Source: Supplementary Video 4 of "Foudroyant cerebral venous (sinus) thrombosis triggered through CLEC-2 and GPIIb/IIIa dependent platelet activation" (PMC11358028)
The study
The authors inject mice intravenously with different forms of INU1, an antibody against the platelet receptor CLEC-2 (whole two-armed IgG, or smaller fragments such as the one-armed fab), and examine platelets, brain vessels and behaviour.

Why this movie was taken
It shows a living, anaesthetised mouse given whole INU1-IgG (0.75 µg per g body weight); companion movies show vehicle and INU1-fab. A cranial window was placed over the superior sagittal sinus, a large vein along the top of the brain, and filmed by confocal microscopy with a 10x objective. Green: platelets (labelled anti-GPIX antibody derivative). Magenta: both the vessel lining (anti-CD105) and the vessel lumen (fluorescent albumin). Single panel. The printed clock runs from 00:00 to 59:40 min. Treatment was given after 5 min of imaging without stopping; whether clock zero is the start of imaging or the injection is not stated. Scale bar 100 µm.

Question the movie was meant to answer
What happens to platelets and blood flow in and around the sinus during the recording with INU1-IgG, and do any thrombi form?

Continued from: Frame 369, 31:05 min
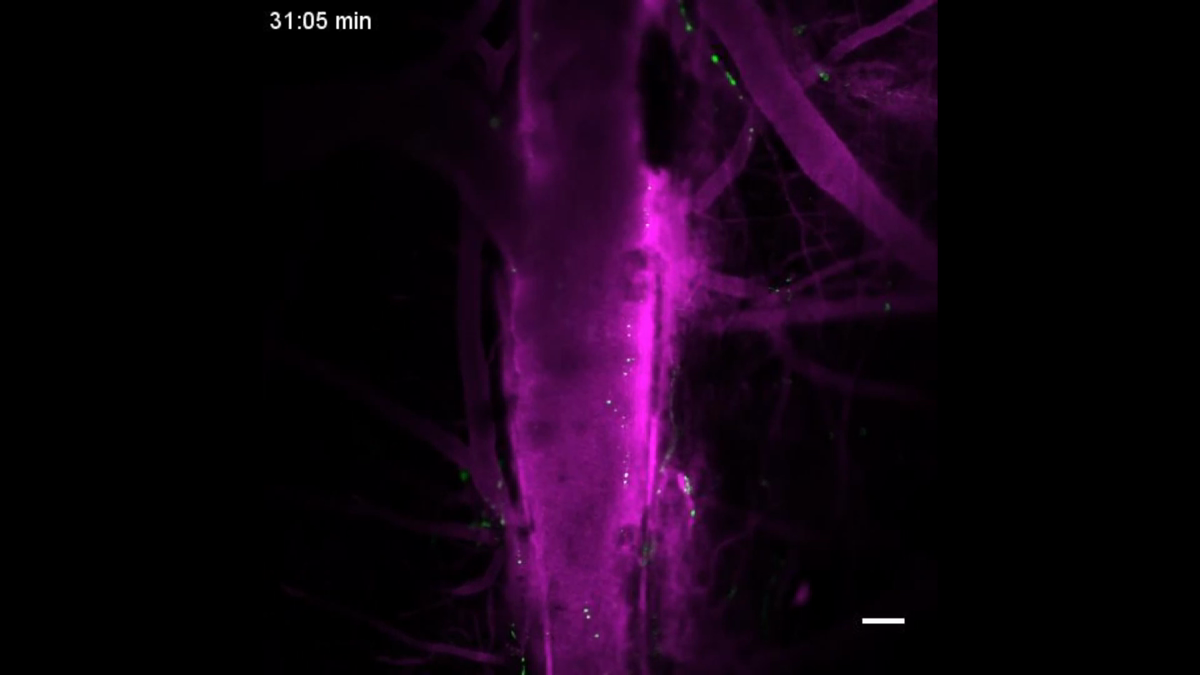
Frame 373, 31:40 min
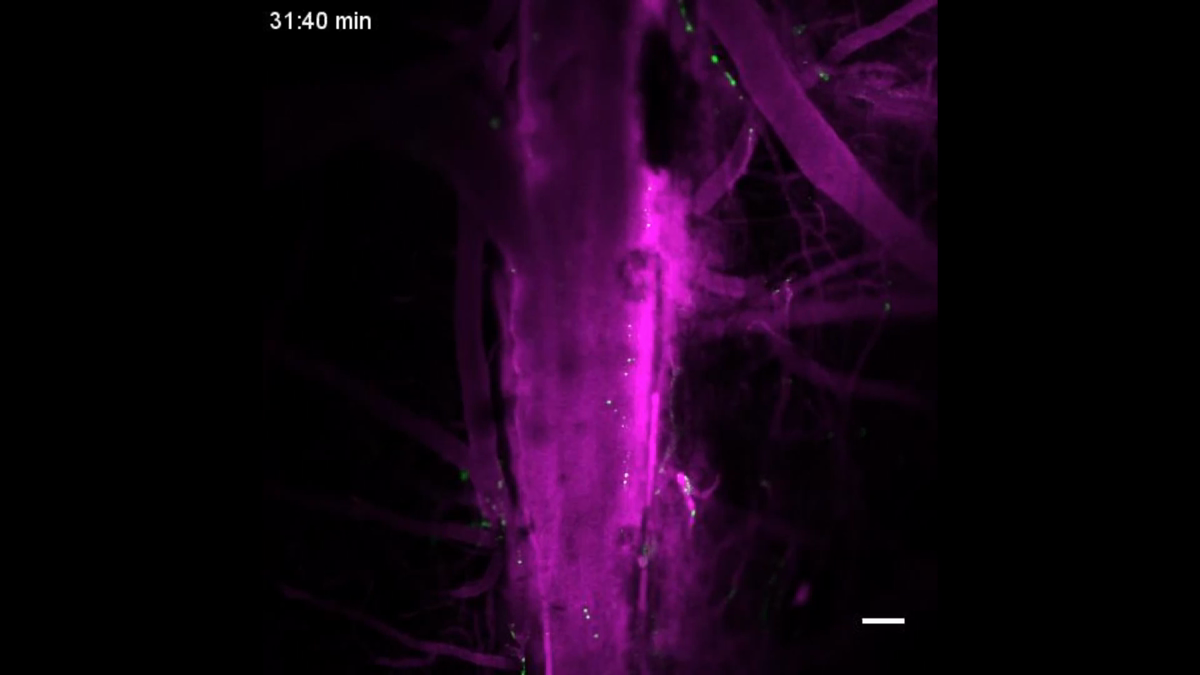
The platelets stay on their depleted plateau, and the abrupt change in albumin is more likely a shift in what is being viewed than a change in the blood. Between 31:20 and 31:30 nearly the whole field brightens by about a sixth, including tissue capillaries and the large vein, and fine vessels sharpen. Vessels this far apart would not gain plasma within ten seconds, so tissue or focus movement best explains most of it. The recovery of the region that had dimmed therefore weakens a clot as its cause.

The middle of the sinus gains more than the rest and shows bands along its axis, clearest at 31:30 and softer by 31:40. The bands line up between neighbouring stretches of the lumen, as streams of unevenly labelled blood running side by side would. Such streams would blur if blood stood still, so the bands hint at continuing flow, but they appear together with the shift, so flow remains unproven.

In the narrow channel beside the wall, the sharp end of the albumin column lengthens by 31:20 and partly retreats by 31:40. Plasma shifting back and forth in a poorly drained channel could do this, as could depth movement. A short branch appears beside the platelet-bearing side vessel, either refilling or coming into focus. The adherent clusters neither grow nor detach, and no occluding thrombus forms.

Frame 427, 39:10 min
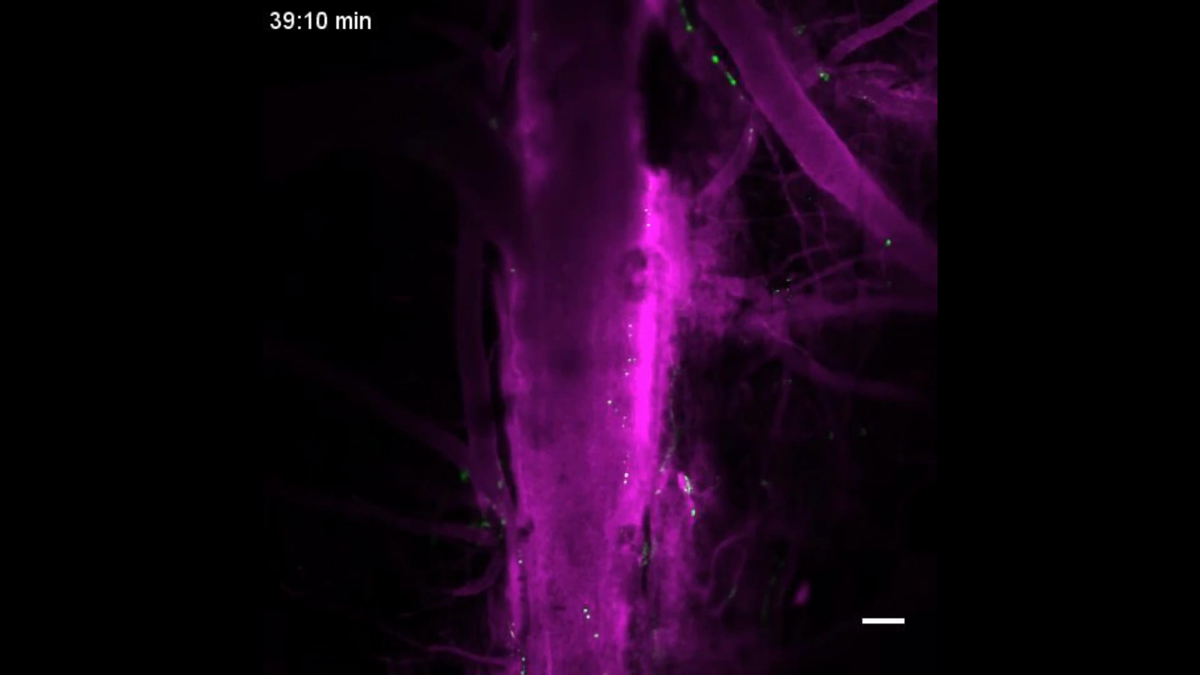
A small platelet body breaks loose from a side vessel and lodges again at the large vein, while platelets in the sinus stay depleted and adherent. The spot that had sat in a fine vessel beside the large vein starts to move at 37:30 and travels about 140 µm to the vein's edge by 37:45, where it stays. Blood probably carried it, so at least some drainage beside the sinus still moves, and platelets held in small vessels can be released and caught again.

Albumin haze outside the sinus strengthens modestly around the crossing side vessels. It is clearest at about 36:30 and still blurs their outlines at 39:10. This spread across vessel borders supports leakage into the dura, although movement of the tissue in depth may add to it.

The narrow wall channel loses its bright albumin columns in steps: the upper one by about 32:05, the lower by about 33:10. A dark slit with platelet specks remains at its lower part. Plasma may have drained, or packed red cells may now exclude albumin behind a partial plug. A depth shift could also contribute, since a bright line along the opposite wall vanishes too. The sinus clusters do not grow. Albumin still spans the sinus, and no occluding thrombus is visible.

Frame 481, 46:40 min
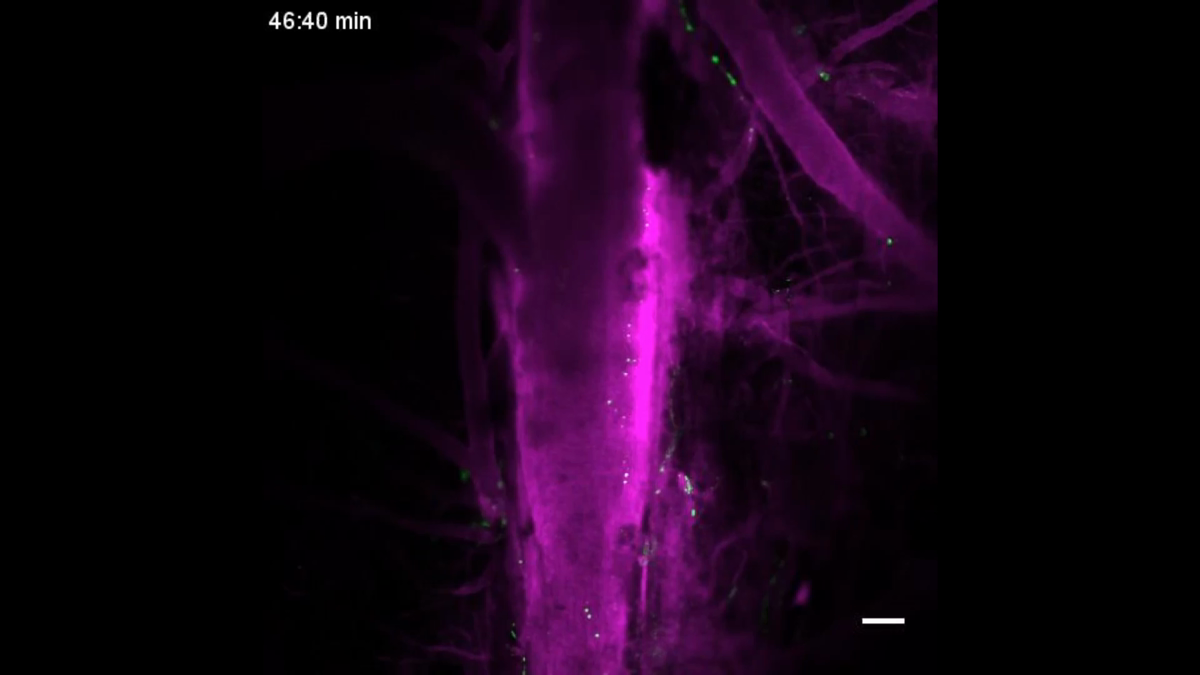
Plasma albumin re-enters part of the narrow wall channel, while platelets stay on their depleted plateau. A thin albumin column appears in the lower channel by about 42:55 and persists to 46:40. It ends at the small platelet deposit, beyond which the slit stays dark. That boundary supports the partial-plug idea, with platelets and perhaps packed red cells limiting plasma passage, although a small depth shift could also expose the column. The deposit itself gains some platelet signal over these minutes, so slow addition of platelets there is possible.

The haze around the crossing side vessels becomes patchier and weaker, while haze farther along the dura, beyond the platelet-bearing side vessel, strengthens. Leaked albumin may be dispersing from one place to another, but a slow tilt of the tissue could give the same pattern. The bright wall band persists, so plasma is still retained there.

The sinus clusters hold position without growing, and the platelet body that lodged at the large vein's edge also stays, so its second arrest is lasting. The opposite sinus wall looks drawn inward by 46:40, with a dim strip outside it; a changed optical section is likelier than narrowing. Albumin still spans the sinus, and no occluding thrombus is visible.

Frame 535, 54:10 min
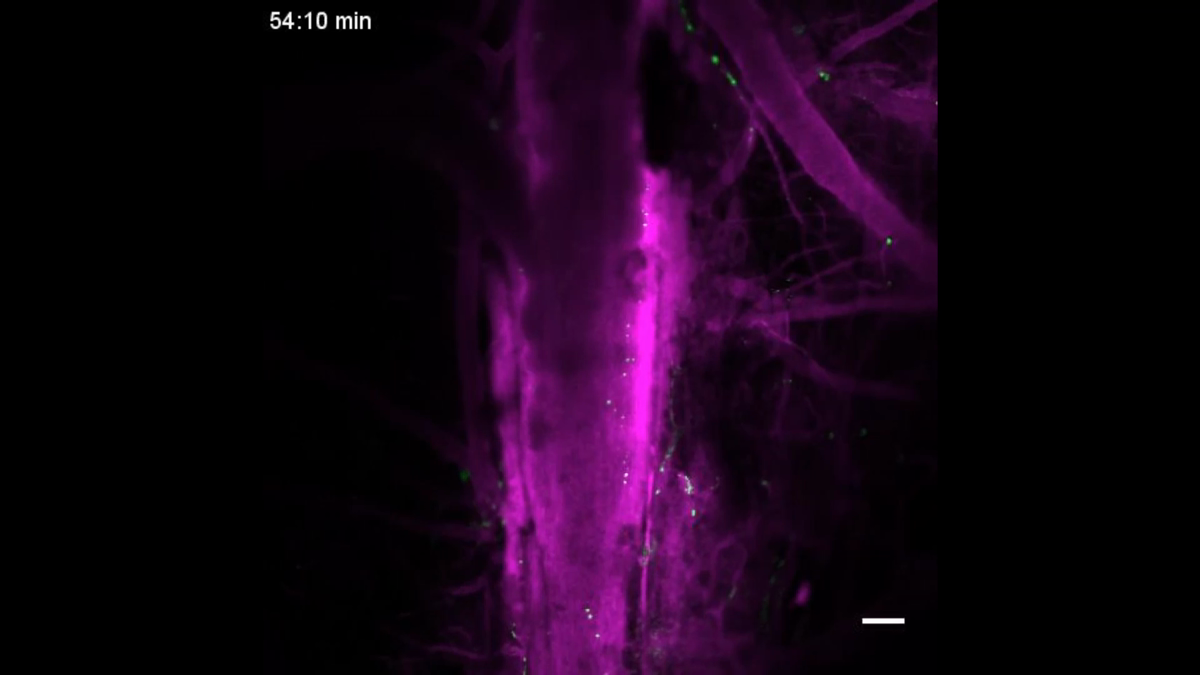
Plasma albumin fills a second compartment, along the opposite sinus wall, while platelets stay on their depleted plateau. The dim strip outside that wall brightens patchily by 49:10, forms a long, interrupted band by 50:25 and persists to 54:10, separated from the lumen by a thin dark line. Albumin may be leaking into the wall or dura, or plasma may be filling a slow parallel channel. This revises the 46:40 note: the strip is probably a real space rather than only a changed optical section, although side vessels next to it dim, so some depth shift is likely.

In the narrow wall channel, albumin now also lies beyond the platelet deposit, nearly joining the bright wall band by 54:10. The deposit is therefore at most a partial plug, and plasma may get past it or enter from the far end.

The adherent clusters neither grow nor detach. Albumin still spans the sinus, with no occluding thrombus visible.

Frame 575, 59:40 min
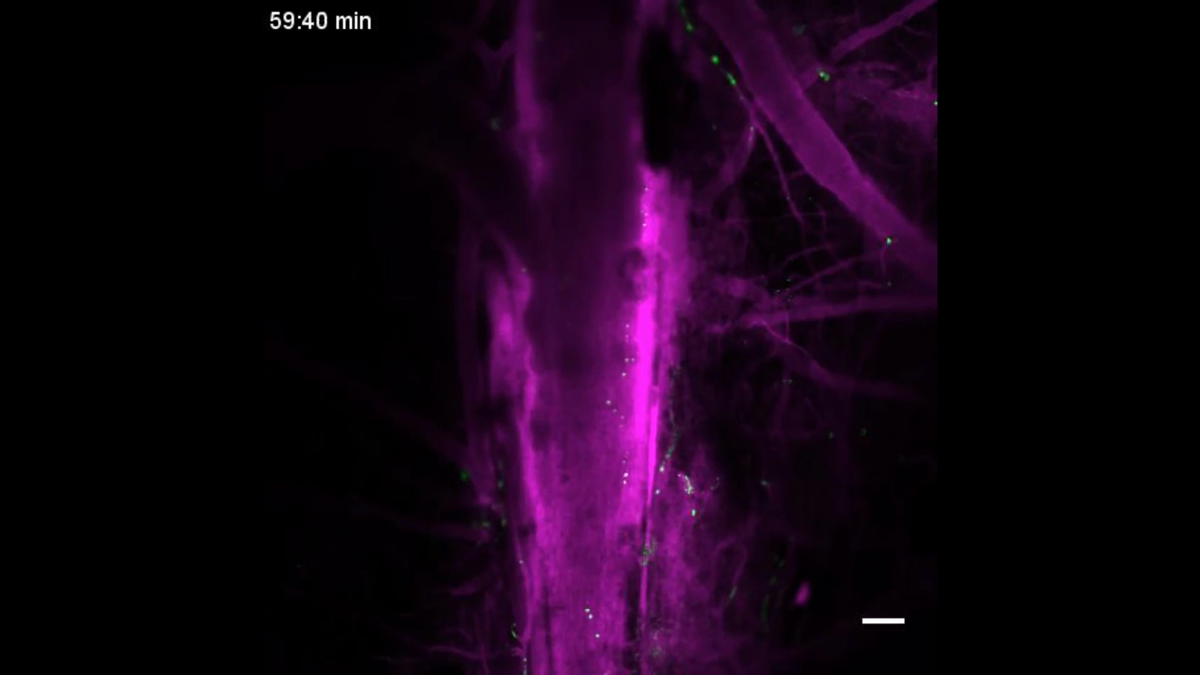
Plasma drains from most of the compartment along the opposite sinus wall while it fills more of the narrow channel on the near side. The opposite band loses albumin first at its lower end by 57:55, then along its middle, leaving mainly an upper patch at 59:40. Clearance within about three minutes makes leakage into tissue, suggested at 54:10, less likely there than plasma in an intermittently filled parallel channel, although a depth shift could contribute.

In the near-side channel, albumin beyond the platelet deposit brightens and extends upward beside the wall band from 55:05. This supports incomplete plugging, but the direction of flow is unknown. The wall band itself persists, so retained or leaked plasma remains possible there.

The adherent platelet clusters still neither grow nor detach, and free-platelet speckle has not returned. By the end, platelets are depleted from the visible stream with small persistent deposits, but no occluding sinus thrombus has formed in this field. Albumin still spans the sinus, which alone cannot prove normal flow.

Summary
CLEC-2 is a platelet receptor that signals through Syk when clustered; two-armed INU1-IgG activates mouse platelets, while its fab does not in vitro (PMC10082178). The title card counts time from injection. At 00:00 the sinus carries many fine platelet specks. Their signal halves by about 01:20 and is near background by 02:45, as expected if crosslinked platelets aggregate and are trapped or cleared. A deposit in a side vessel doubles at the same time (00:50–01:40), so some probably lodge nearby; other organs are not shown. A string of small clusters then stays fixed near one wall to 59:40 without growing, while free-platelet speckle never returns. Probably too few responsive platelets remain to build a thrombus.

Albumin behaves separately. A patch beside the wall brightens over the first nine minutes, a band extends along the wall by 26:05, and haze outside it is clearest near 36:30, suggesting leaked or retained plasma. Channels along both walls fill and partly empty (20:40–59:40), so some side drainage may be intermittent. Slow tilt or focus drift contributes: the sinus dims near the large branch and brightens at its far end, and nearly the whole field steps brighter at 11:05 and 31:30. Albumin spans the sinus throughout.

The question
Circulating platelets become sparse within three minutes of INU1-IgG and remain so at 09:40, 26:05, 39:10 and 59:40. Small persistent deposits form, but no growing or occluding sinus thrombus appears in this field. The companion INU1-fab movie looks very different: platelet masses start growing in the sinus at about 12–13 min and occupy much of it by 54 min. The vehicle movie shows no such masses in 40 min, but its platelet label does not resolve single platelets, so it cannot serve as a control for the platelet loss. Each movie shows one animal. Albumin filling shows a lumen without visible obstruction. A clump streaked along the axis at 02:10 and a platelet body carried about 140 µm to the large vein's edge at 37:30–37:45 indicate moving blood at those moments, but sinus flow speed over the hour cannot be measured.

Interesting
First, the fixed clusters neither grow nor detach for nearly an hour. They could mark local endothelial injury or ligand, with growth limited by platelet shortage or desensitised CLEC-2. I am confident of their persistence, but not of the cause. Transfusing differently labelled normal or CLEC-2-deficient platelets, and staining the wall for podoplanin and von Willebrand factor, would separate these.

Second, albumin spreads beside the sinus with few platelets there. Platelet loss might weaken the vascular barrier, but window surgery, slow plasma or tissue tilt could contribute; leakage is moderately likely. Platelet deposits outside the near wall gain signal while those on the opposite side fade, which fits tilt at least as well as recruitment. Separate tracers of different sizes, z-stacks and antibody-depleted controls would test it.

Third, albumin in the near-wall channel stops at a platelet deposit at 46:40, then lies beyond it by 54:10. A partial plug or filling from the far end could explain this; confidence is low. Fast line scans with labelled red cells and depth stacks would show flow direction and blockage.

